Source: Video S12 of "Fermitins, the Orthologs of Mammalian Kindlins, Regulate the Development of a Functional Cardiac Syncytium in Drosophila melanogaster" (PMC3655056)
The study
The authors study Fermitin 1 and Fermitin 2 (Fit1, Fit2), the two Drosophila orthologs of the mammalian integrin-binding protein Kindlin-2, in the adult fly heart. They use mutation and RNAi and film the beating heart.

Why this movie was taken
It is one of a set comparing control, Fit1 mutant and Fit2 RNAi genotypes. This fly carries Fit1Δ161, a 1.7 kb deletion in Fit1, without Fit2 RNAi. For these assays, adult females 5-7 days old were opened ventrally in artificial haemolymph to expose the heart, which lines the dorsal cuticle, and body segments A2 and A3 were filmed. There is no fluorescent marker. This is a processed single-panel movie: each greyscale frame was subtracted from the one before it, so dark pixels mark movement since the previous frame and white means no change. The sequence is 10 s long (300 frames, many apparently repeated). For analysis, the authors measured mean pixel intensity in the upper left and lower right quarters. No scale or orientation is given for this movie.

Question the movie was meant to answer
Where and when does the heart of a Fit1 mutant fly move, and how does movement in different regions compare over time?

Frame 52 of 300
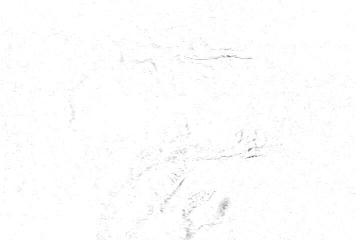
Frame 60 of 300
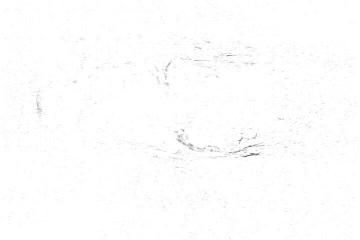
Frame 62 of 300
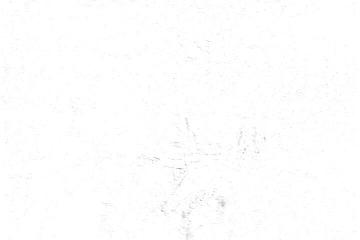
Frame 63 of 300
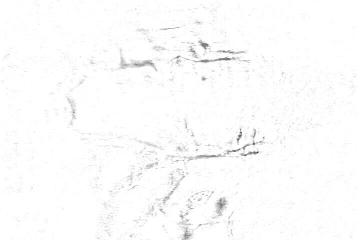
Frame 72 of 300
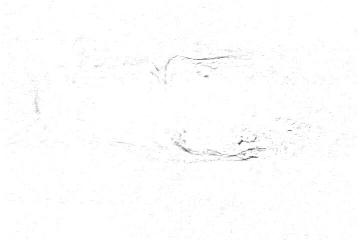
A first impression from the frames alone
The first motion of a beat may be along the tube, before the walls close. Seen: at frame 62 both walls are almost still, yet short strokes running across the tube appear at the lip and near the rounded body on one wall, together with faint motion in the adjacent folds. At frame 63 the same strokes persist and the lengthwise wall lines switch on. Frame 74 shows similar strokes with weak wall lines. Inference: an edge lying across the tube shows up when it shifts lengthwise, so the earliest displacement here may be axial. A neighbouring stretch that contracts first could tug this one lengthwise, or the ventral longitudinal fibres could shorten before the circular myofibrils. Lip movement alone could explain the longest stroke, but not the strokes near the rounded body.

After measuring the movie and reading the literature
Lengthwise slide before squeeze: one beat, not typical
In the flagged mutant fly heart one beat really does start with a slide along the tube, but most of its beats do not start that way at the flagged spot, whereas in two control hearts (48 of 48 beats, one fly each) the tube slides lengthwise about one video frame before it squeezes.

An insect heart is a muscular tube that empties by squeezing inward. The first reader noticed that at frame 62 of a difference movie of a Fit1-mutant fly heart, the walls were almost still while short strokes lay across the tube, and asked whether a beat starts with a slide along it.

First, what counts against this. In that heart it is not the rule. At the columns holding the rounded body, axial motion came first in 4 and 5 of 27 beats; in the first moving transition the body was axial-only in 2 of 26 and moved inward at least as fast in 21. Whole-tube timing flips with the definition: 20-26 of 27 axial first by fraction of peak, 11 or 7 of 27 by fixed speed. By the reader's own refutation test, the general claim is not established in this fly. And no calcium signal or off-field view exists here, so no cause can be tested directly.

The strokes themselves are real. S12 is a half-rectified difference of S11. In S11 the near wall and rounded body moved about 0.3 px along the tube at frame 62, and about 0.1 px outward; one frame later both walls closed.

The comparison movies gave the stronger result. In two w1118 hearts the tube shifted lengthwise before closing in 20 of 20 beats (S9) and 28 of 28 (S1), by 0.75 to 1.1 frames, 25-38 ms, with equal baselines and three relative thresholds; fixed thresholds gave 19-20 of 20 and 26-28 of 28. S13, without the Gal4 driver, gave 23 of 23 relative, but 13 of 21 and 5 of 14 by fixed speed, and its surroundings move too. S15 was unresolved. Single columns in S1 vary, with x=212 at 9 of 27.

Why? If this segment's own longitudinal fibres shortened first, its landmarks should converge. They separate: the segment lengthens just before closure in all 71 beats of S1, S9 and S13, though in S1 and S13 it was lengthening earlier too, and the rate rose in 20/20, 22/23 and 23/28 beats of S9, S13 and S1. In S1 the pull is strongest at the left edge, where closure begins. I infer, at about 50%, that a neighbouring stretch off the left contracts first and draws the tube toward it, as a travelling contraction in a wall with helical and longitudinal muscle might do.

The source text passages and Figs 1, 3, 4 and 6 do not consider axial motion. I found no print report of this order, but my search was limited and the parts are known. Limits: 33 ms sampling, one fly per movie, unknown orientation, possible depth motion. Any mutant-control difference is anecdotal.

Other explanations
A. Ventral longitudinal fibres in this segment shorten before circular myofibrils. For: such fibres underlie the adult heart. Against: the visible segment lengthens before closure in S1, S9 and S13. They could still supply an off-field pull. 12%.
B. Beat variability in S11: small inward motion usually accompanies the first axial motion and was absent at 62. For: rounded body axial-only in 2/26, inward at least axial in 21/26; axial first locally in 4/27. It explains why frame 62 stands out but not the 48/48 beats in S1 and S9. As the whole account of frame 62: 27%.
C. Whole-preparation shift. Against: outside tissue almost still in S11, S9 and S1. Not excluded in S13. Dark specks are no control: they sit at the same pixels in different flies, so they are camera dust. 5%.
D. Lip movement or overlying tissue. Folds outside the wall do move axially first (median 1.30 px/frame along, about 0 across), but the rounded body and lower-wall patch also moved at 62. 3%.
E. Compression, rectification or tracker error. Against: raw film agrees, self-test passes. Depth motion could mimic small shifts and is untested. 3%.

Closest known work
Nearest opened: PMC10822924, review of alary muscles. Same: heart wall of helically oriented striated cells with ventral longitudinal muscle beneath, elastic suspension stretched in systole in Calliphora. Different: no axial-before-inward timing in the passages read. What is left as new is only the measured order and lead in S1 and S9.
PMC5362267 (opened by keyword): intact-fly heart wall position, contraction onset, anterograde and retrograde beats. Same: onset timing. Different: passages read time motion from wall position across the tube, with no axial component.
PMC10744189 (opened): origin of the ventral longitudinal muscle; no beat mechanics in the passages read.
PMC10130661 (opened by keyword): nothing on axial motion in passages read.
PMC2944847 and PMC6121077 (not opened; abstracts): peristaltic, direction-switching mosquito heartbeat, from which upstream traction would be expected.
PMC11161577 (not opened): automated fly heart segmentation.

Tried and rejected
Tracking to a common diastolic reference: between-beat drift of 1-3 px swamped onset; replaced by frame-to-frame velocity. Camera-dust patches as stationary tissue: rejected. Column energy onset in S11: no clear left-to-right delay across most of the heart, slight lag at x>256. Axial-only counts in checks ignore slow diastolic leftward drift and outward filling, so baseline-subtracted timing was used instead. Unequal baseline windows in a check were replaced by equal ones; whole-tube order in S1, S9 and S13 held. S15: only 9 inward peaks in 200 frames; axial and inward speeds correlate 0.75 at zero lag and 0.71 with inward one frame later, so a lead is not resolved.

